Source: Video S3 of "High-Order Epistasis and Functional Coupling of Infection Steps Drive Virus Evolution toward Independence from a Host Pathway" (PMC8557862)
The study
The author tests how individual mutations in poliovirus proteins 2B, 2C and 3A affect steps of infection in human rhabdomyosarcoma (RD) cells with or without the host lipid kinase PI4KB. The mutations come from virus passaged in PI4KB-knockout cells.

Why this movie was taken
To follow infection over time in PI4KB-knockout RD cells (set 1 of two). Cells received, at MOI 10, poliovirus pseudovirus whose genome carries EGFP in place of the capsid genes. Green is EGFP made from the viral genome in infected cells; grey is phase contrast. Four labelled panels: WT (top left), 3A-R54W (top right), 2B-F17L+3A-R54W (bottom left), 2B-F17L,Q20H+3A-R54W (bottom right). The labels name the virus; all cells are knockout. Images every 15 min at 37°C; clock (h:min) 00:00 to 23:45. Scale bar in each panel, small print, probably 50 µm.

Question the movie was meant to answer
In cells lacking PI4KB, does EGFP appear with each virus, and if so when, in how many cells and how brightly?

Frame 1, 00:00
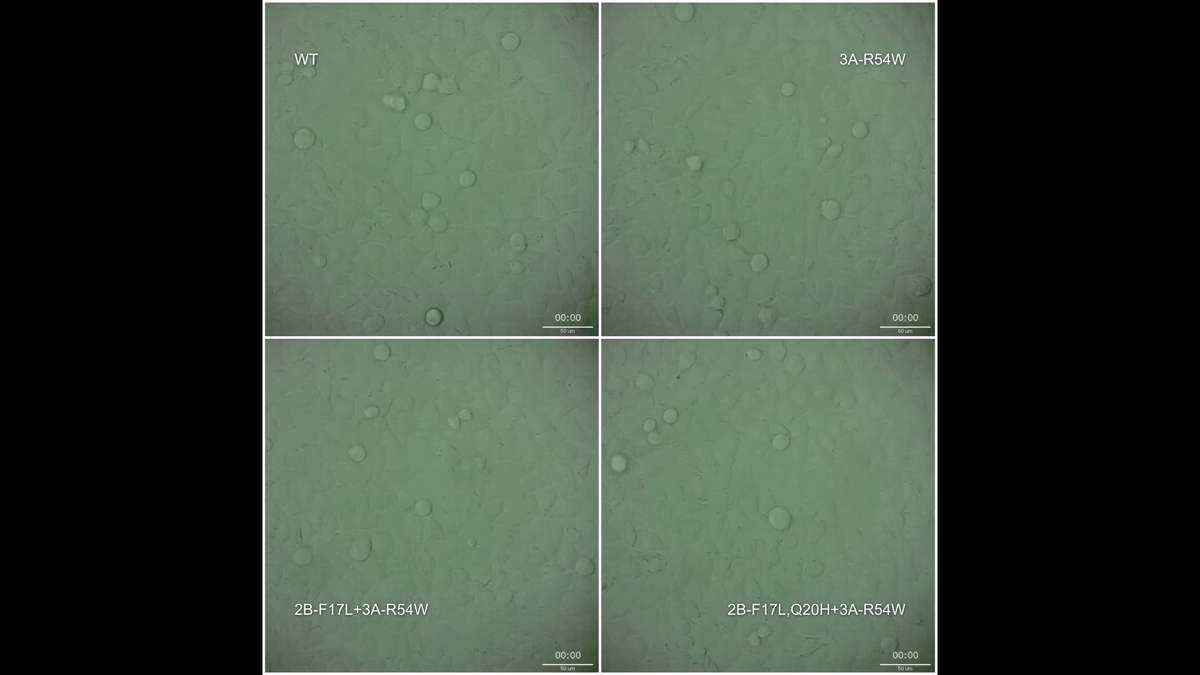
These RD cells form a nearly confluent, flat sheet of human muscle-tumour cells that lack PI4KB, the kinase poliovirus normally exploits to build its replication sites. In ordinary cells, the incoming RNA is translated into a polyprotein and cut into proteins including 2B, 2C and 3A. These help remodel host membranes, where PI4KB makes PI4P, a lipid that draws in cholesterol through OSBP and supports RNA copying. Here that PI4P source is gone, so the experiment asks whether changes in 3A, alone or with one or two in 2B, let the genome replicate anyway. EGFP reports viral translation, and strong signal should require many new RNA copies as templates. Because EGFP replaces the capsid genes, progeny cannot be packaged without supplied capsid, so each lit cell should reflect an initial infection rather than spread.

At 00:00 no cell in any panel stands out with EGFP; the even glow across cells and gaps alike is background. This fits genomes that have yet to yield detectable protein. Most cells are spread and intact, with a few rounded ones in every panel, some paired. These are probably dividing or loosely attached cells; their presence with all four viruses, before any EGFP, argues against viral damage and sets the baseline for later rounding.

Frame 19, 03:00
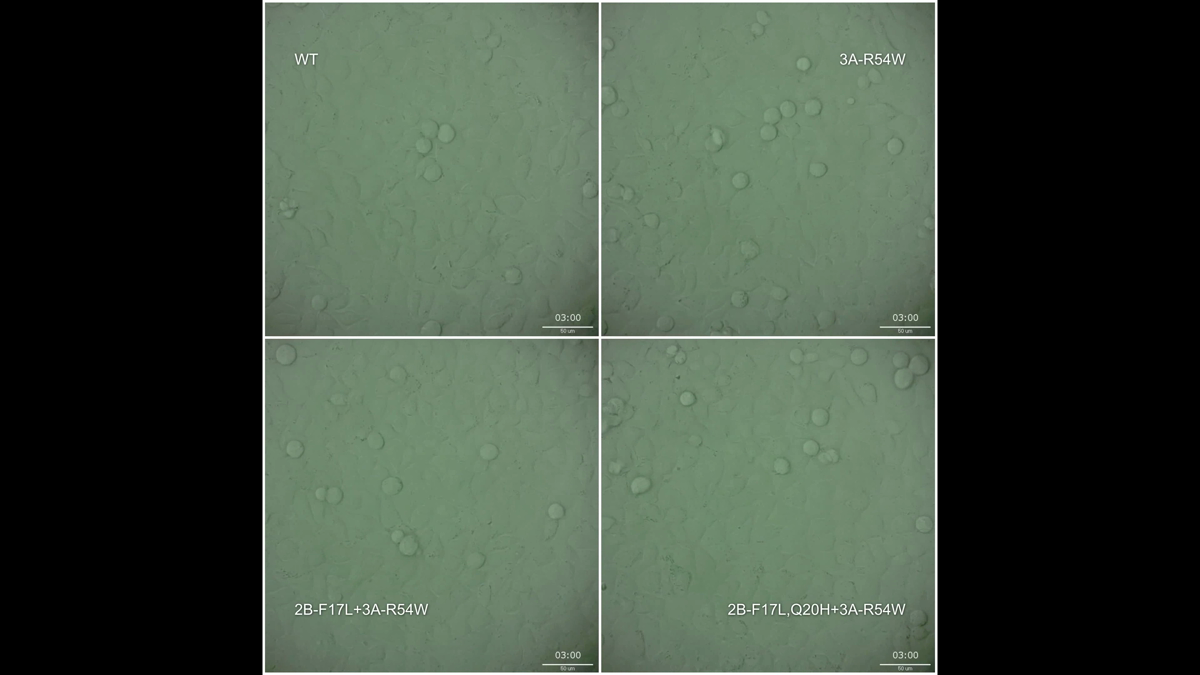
Three hours in, the infections are still silent: no cell with any of the four viruses has made enough EGFP to rise clearly above background. At MOI 10 most cells should have received genomes, so the silence probably reflects the early phase, when a few incoming RNAs are translated and replication sites are only starting to form. In the companion movie of PI4KB-containing RD cells, WT EGFP first appears at about 03:00 and reaches roughly eight cells by 03:15, while the three mutants are still dark at that time. Silence here therefore fits a slow start as well as a block.

The cell sheets stay continuous and mostly spread, with no sign of spreading viral damage. Rounded cells turn over: with WT virus nearly all of the initial ones are gone by 00:45, and others appear later elsewhere. At least two of the WT ones become touching pairs within 15 to 30 minutes and then flatten into the sheet, so mitosis explains part of the rounding, although the fate of many others is not resolved. At 03:00 rounded cells are more numerous with 3A-R54W and the triple mutant than with WT, but without EGFP this cannot be credited to the virus.

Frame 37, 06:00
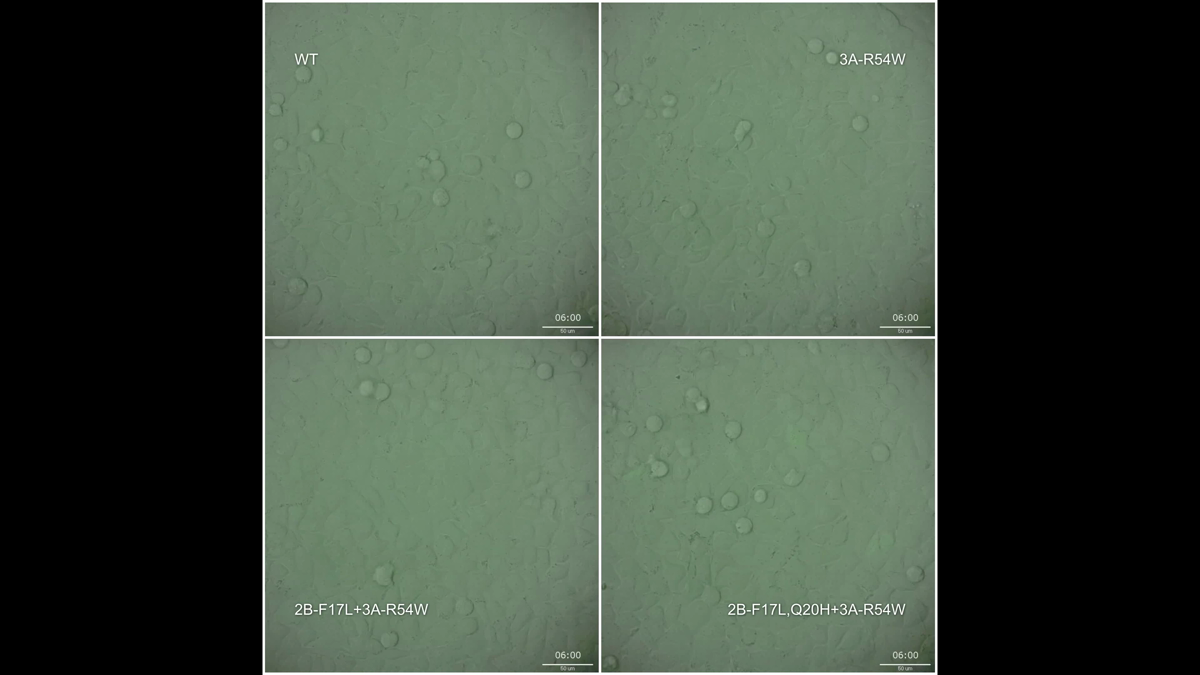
The virus carrying both 2B changes plus 3A-R54W appears to be the first to break the silence. By 06:00 a few cells in its sheet show faint EGFP just above background: one beside a misshapen rounded cell, detectable at 05:45, and two weaker patches among flat cells. If these continue to brighten, translation there is probably now drawing on newly copied RNA, meaning that replication has started without PI4KB. The signal is still close to the detection limit. No cell clearly exceeds background with WT, 3A-R54W or 2B-F17L+3A-R54W, which may mean delay or a block.

The faint cells are mostly spread, so detectable expression precedes any obvious viral rounding in them. In the same sheet, a dark round cell at 04:30 shows a bar-like band across its middle at 04:45, resembling a metaphase plate, is a close pair by 05:00 and has flattened by 05:15. This supports mitosis as one source of rounding and shows that cells in this inoculated sheet can still divide; the nearest lit patch lies roughly 40 µm away, so the daughters are not evidently the expressing cells. All four sheets remain largely intact.

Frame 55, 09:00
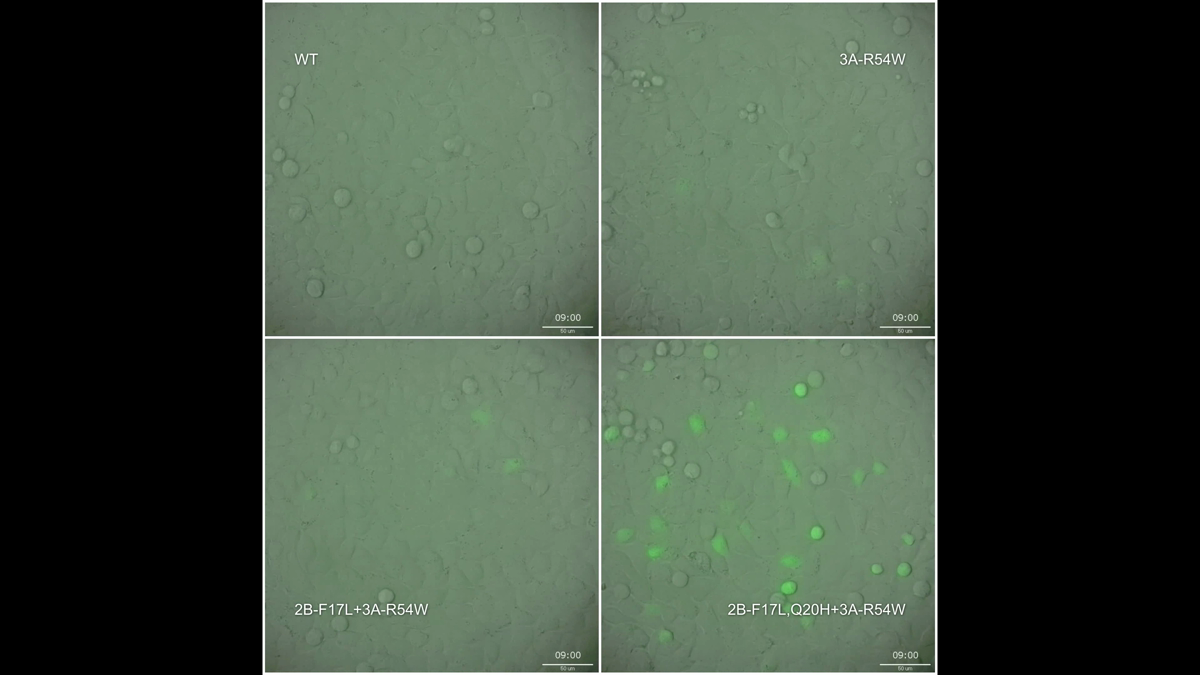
The triple mutant is now clearly expressing its genome without PI4KB. The faint cells of 06:00 brighten steadily, supporting the earlier reading of replication, and new cells keep joining until nearly 30 are lit at 09:00. This capsid-less genome should not spread, so the latecomers are probably slower initial infections. Most cells are still dark despite MOI 10, suggesting that establishing replication remains a variable, limiting step.

One cell with 2B-F17L+3A-R54W glows faintly from about 07:00 and two or three by 08:00; about three do so with 3A-R54W between 08:15 and 09:00; WT stays silent. So 3A-R54W seems to permit some expression, while adding Q20H to F17L brings it an hour or more earlier and to roughly ten times as many cells, perhaps by helping 2B build or use membranes that lack PI4KB-made PI4P.

Some triple-mutant cells light up while elongated, then contract into bright, compact balls by 08:30, consistent with early viral cytopathic change. The order can also reverse: one cell rounds up dark by 06:45, stays round and starts to glow only from about 07:45. Unlit rounded cells occur with every virus, and one in the 3A-R54W sheet breaks into small bodies, perhaps apoptosis, so rounding alone does not mark infection.

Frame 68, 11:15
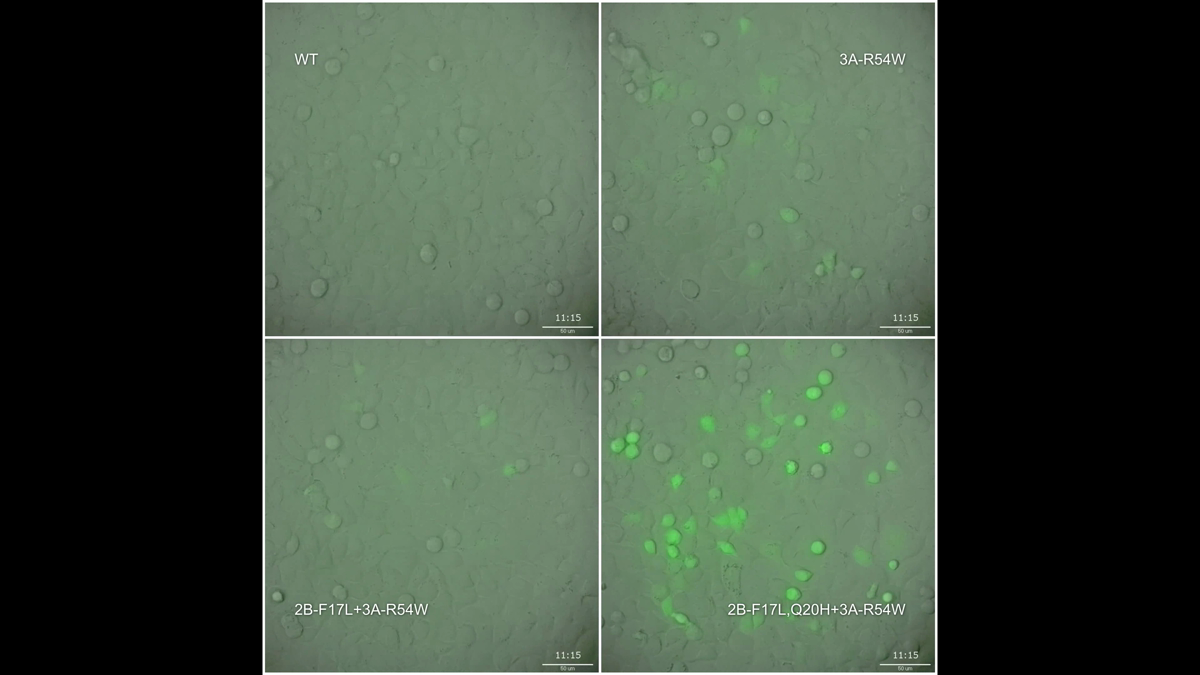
Replication without PI4KB is now becoming detectable in more of the triple-mutant infections, and the earliest are damaging their hosts. Between 45 and 50 cells are lit at 11:15, with newcomers still faint and flat while older ones are bright. Several spread, lit cells contract. One goes from angular at 09:00 to a small, intense ball by 11:00, and another blebs around 10:30 before becoming compact, strengthening the case for viral cytopathic change. Balls lit at 09:00 still hold EGFP two hours later, so their membranes have probably not ruptured. Contraction also concentrates the signal, so brightness overstates new synthesis.

3A-R54W alone is gaining ground, from about three faint cells to roughly a dozen, most of them flat. 2B-F17L+3A-R54W has only about six, so F17L without Q20H gives no visible advantage in this field; the triple mutant's lead appears to require Q20H. WT remains dark, its genomes probably stalled before effective replication, while its rounded cells keep turning over unlit.

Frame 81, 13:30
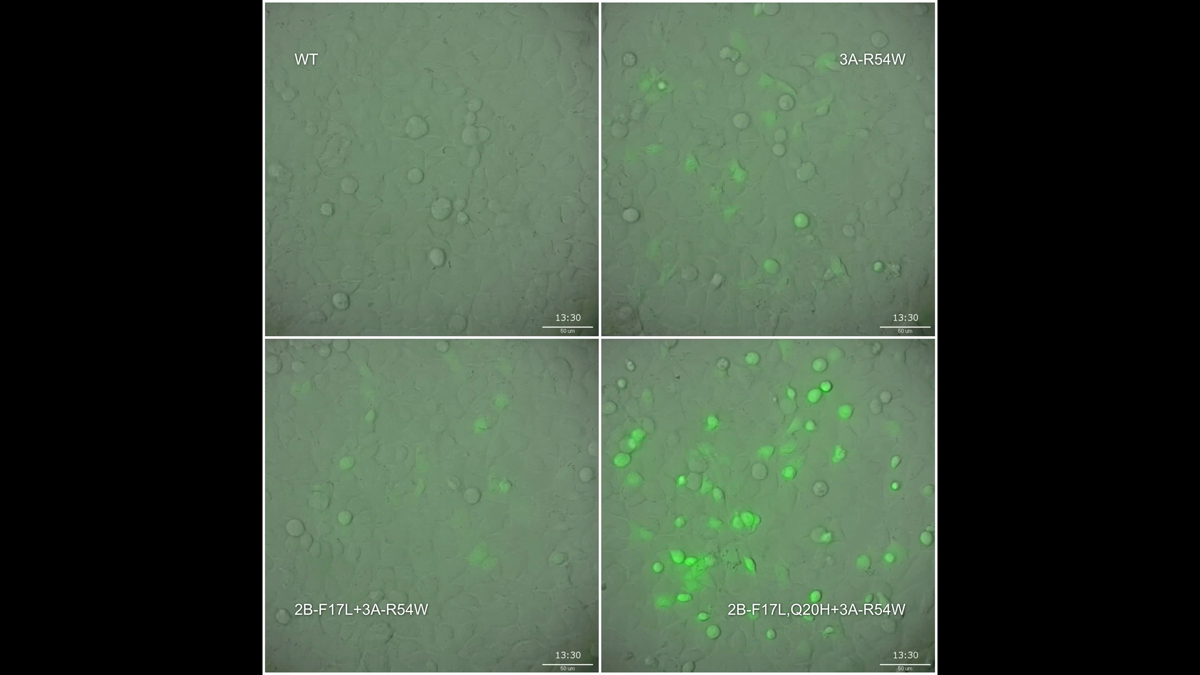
The slower mutants are now following the triple mutant's course several hours behind, so 3A-R54W alone seems enough to start replication without PI4KB, though inefficiently. With 3A-R54W, clearly lit cells rise to about 15–20. A flat one rounds by 13:30, so this virus also appears to cause cytopathic change. Its brightest ball has a different history: it was a dark, compact oval cell at 09:00, gained EGFP from about 10:45 and was round and bright by 12:00, so its shape changed before expression became visible. 2B-F17L+3A-R54W reaches about a dozen, mostly faint, and two are rounded; F17L still adds no clear benefit. Dimmer cells as well as later ones suggest that RNA copying is slower within each cell, perhaps because fewer replication sites work.

Triple-mutant infections gain fewer newcomers, reaching roughly 50 lit cells, so susceptible cells may be running low, although many remain dark. Several balls keep their EGFP, while a crowded cluster becomes irregular and granular, probably cells deteriorating, although overlap obscures individual fates. WT still makes no detectable EGFP at 13:30, which increasingly favours a block over a short delay.

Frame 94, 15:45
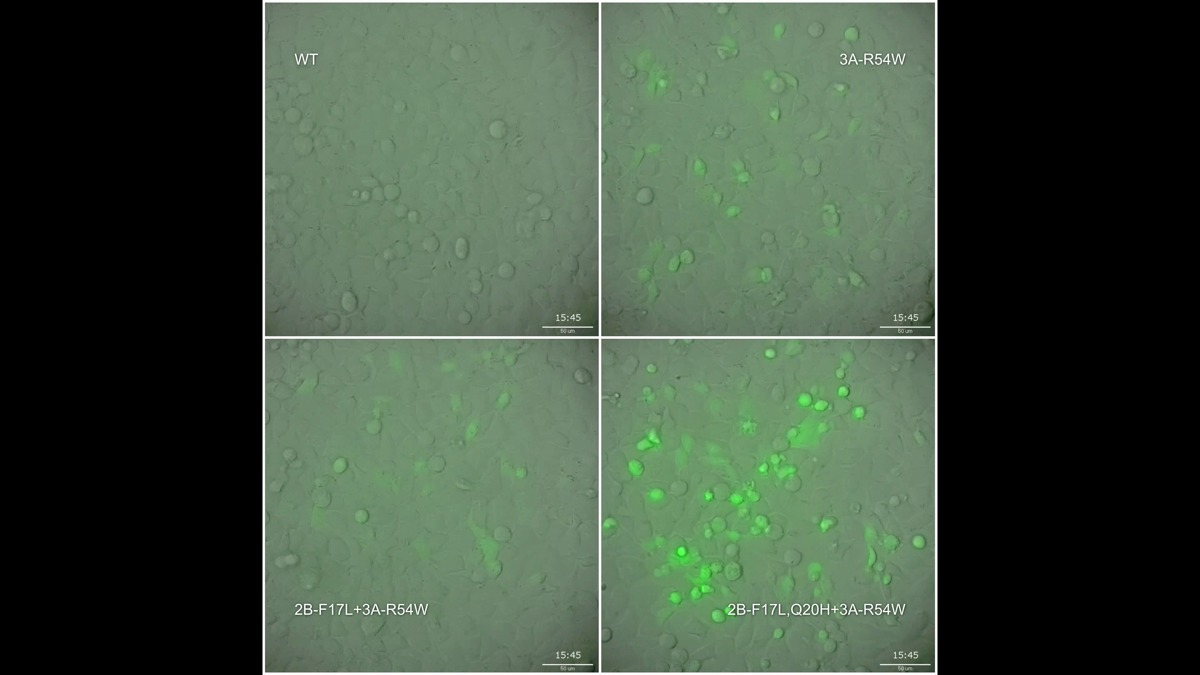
The triple mutant's first infections are now breaking up, while EGFP in the sheet as a whole still rises by about a fifth: clearly lit cells stay just above 50, because flat newcomers, including one broad, bright cell, more than offset those that fragment. One bright, compact cell starts to bleb around 14:30–15:00 and is a dim spray of small bodies by 15:45. A neighbouring cluster fragments similarly by 15:15. Dimming suggests that EGFP is leaking or being dispersed, so the intact membranes inferred earlier are not permanent, although many balls still hold their signal.

The blebbing resembles apoptosis. In HeLa cells, poliovirus infection that is restricted can end in apoptosis rather than the classical cytopathic effect; these weakened infections may do likewise, but an unlit cell is also blebbed here, so some death may be unrelated.

3A-R54W creeps to about 20–25 clearly lit cells. Its bright ball of 13:30 becomes irregular by 15:00, then pale and blebbed, the same fate despite slower replication. 2B-F17L+3A-R54W gains a few dim, mostly flat cells, its two rounded ones persisting. WT remains dark.

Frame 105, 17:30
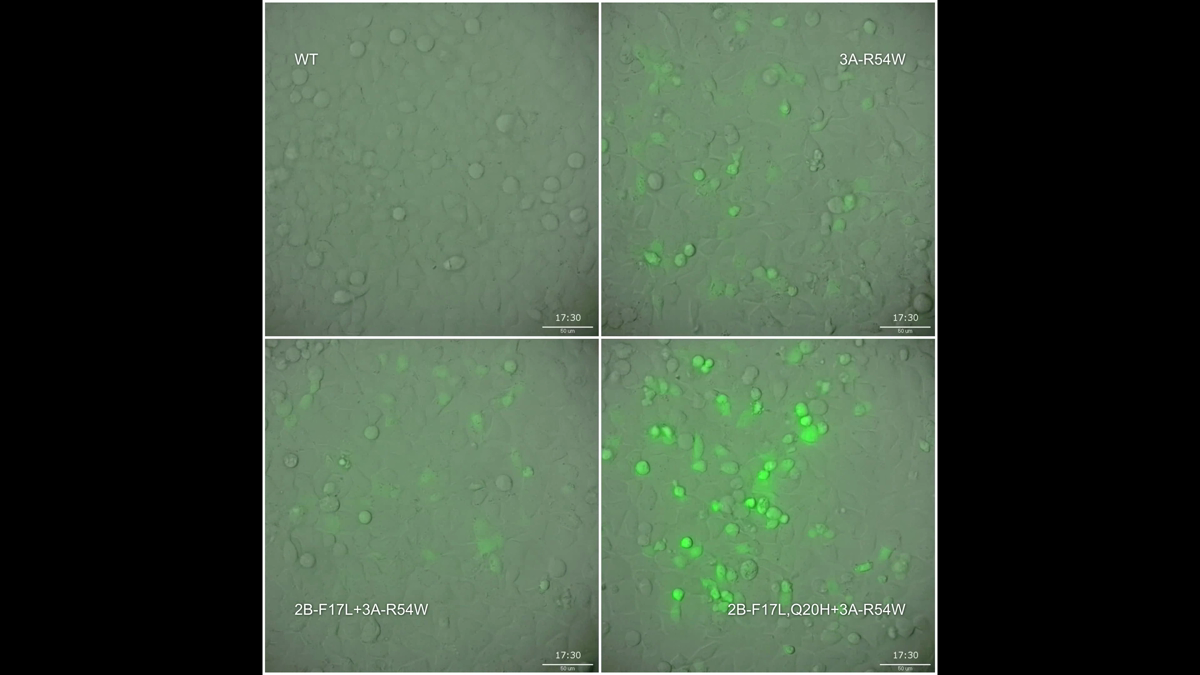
The triple-mutant infections are close to a steady turnover, with the lit population still near 50 as flat cells mature and older ones die. The broad, bright flat cell of 15:45 narrows by 17:30 but is still diffuse, and some faint flat cells brighten, so viral translation probably continues in the slower infections. Collapse can be quick: one bright ball is intact at 16:00 but dim and irregular by 16:15, suggesting that membrane failure or fragmentation abruptly releases EGFP. Another compact cell breaks into dim bodies more gradually.

The weaker viruses also kill cells, yet both are still gaining ground. With 3A-R54W, an angular lit cell becomes a ball while another blebs apart, but recruitment outpaces loss: clearly lit cells rise from about 25 to the low 30s and the sheet's EGFP grows by roughly a quarter. With 2B-F17L+3A-R54W, one of the two long-lived balls fragments by 17:15, while lit cells rise to about 24, most of them flat and dim.

WT stays dark, and its smooth rounded cells come and go without the widespread fragmentation seen with the triple mutant.

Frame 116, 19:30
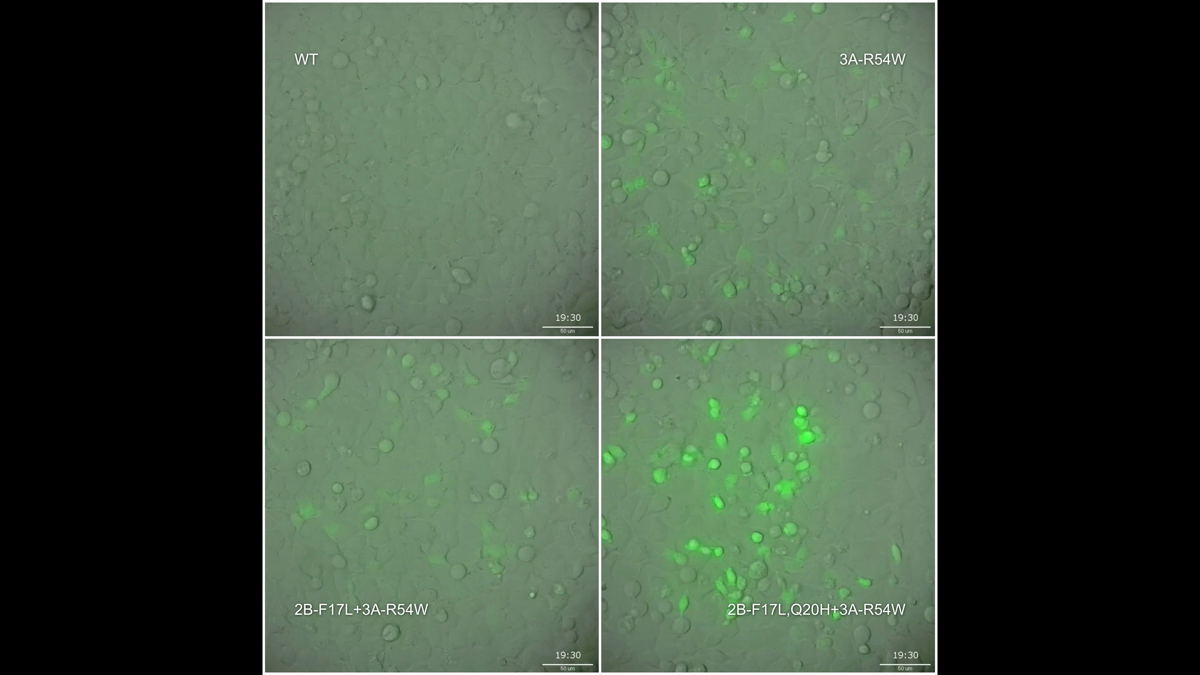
With the triple mutant, cell loss now slightly outpaces new expression, so the lit population slips to the mid-40s. A trio of bright balls shrinks to one by 18:30, which dims by 19:30, and a tight central cluster of balls thins to one or two. They may have lost EGFP through failing membranes or simply detached. Other cells still mature: a broad, diffuse lit cell beside two long-lived balls becomes compact between 19:00 and 19:30, suggesting that cells enter cytopathic change hours apart.

With 3A-R54W, two paired balls keep their EGFP until about 19:00, then are dim clumps of small bodies by 19:30, so collapse again looks abrupt. Most remaining lit cells are dim. In 2B-F17L+3A-R54W, the surviving long-lived ball pales while staying round, consistent with leakage without fragmentation, as a few elongated cells brighten faintly.

WT remains dark. Many of its rounded cells disappear by 18:15 while the sheet stays continuous, compatible with respreading or drifting away.

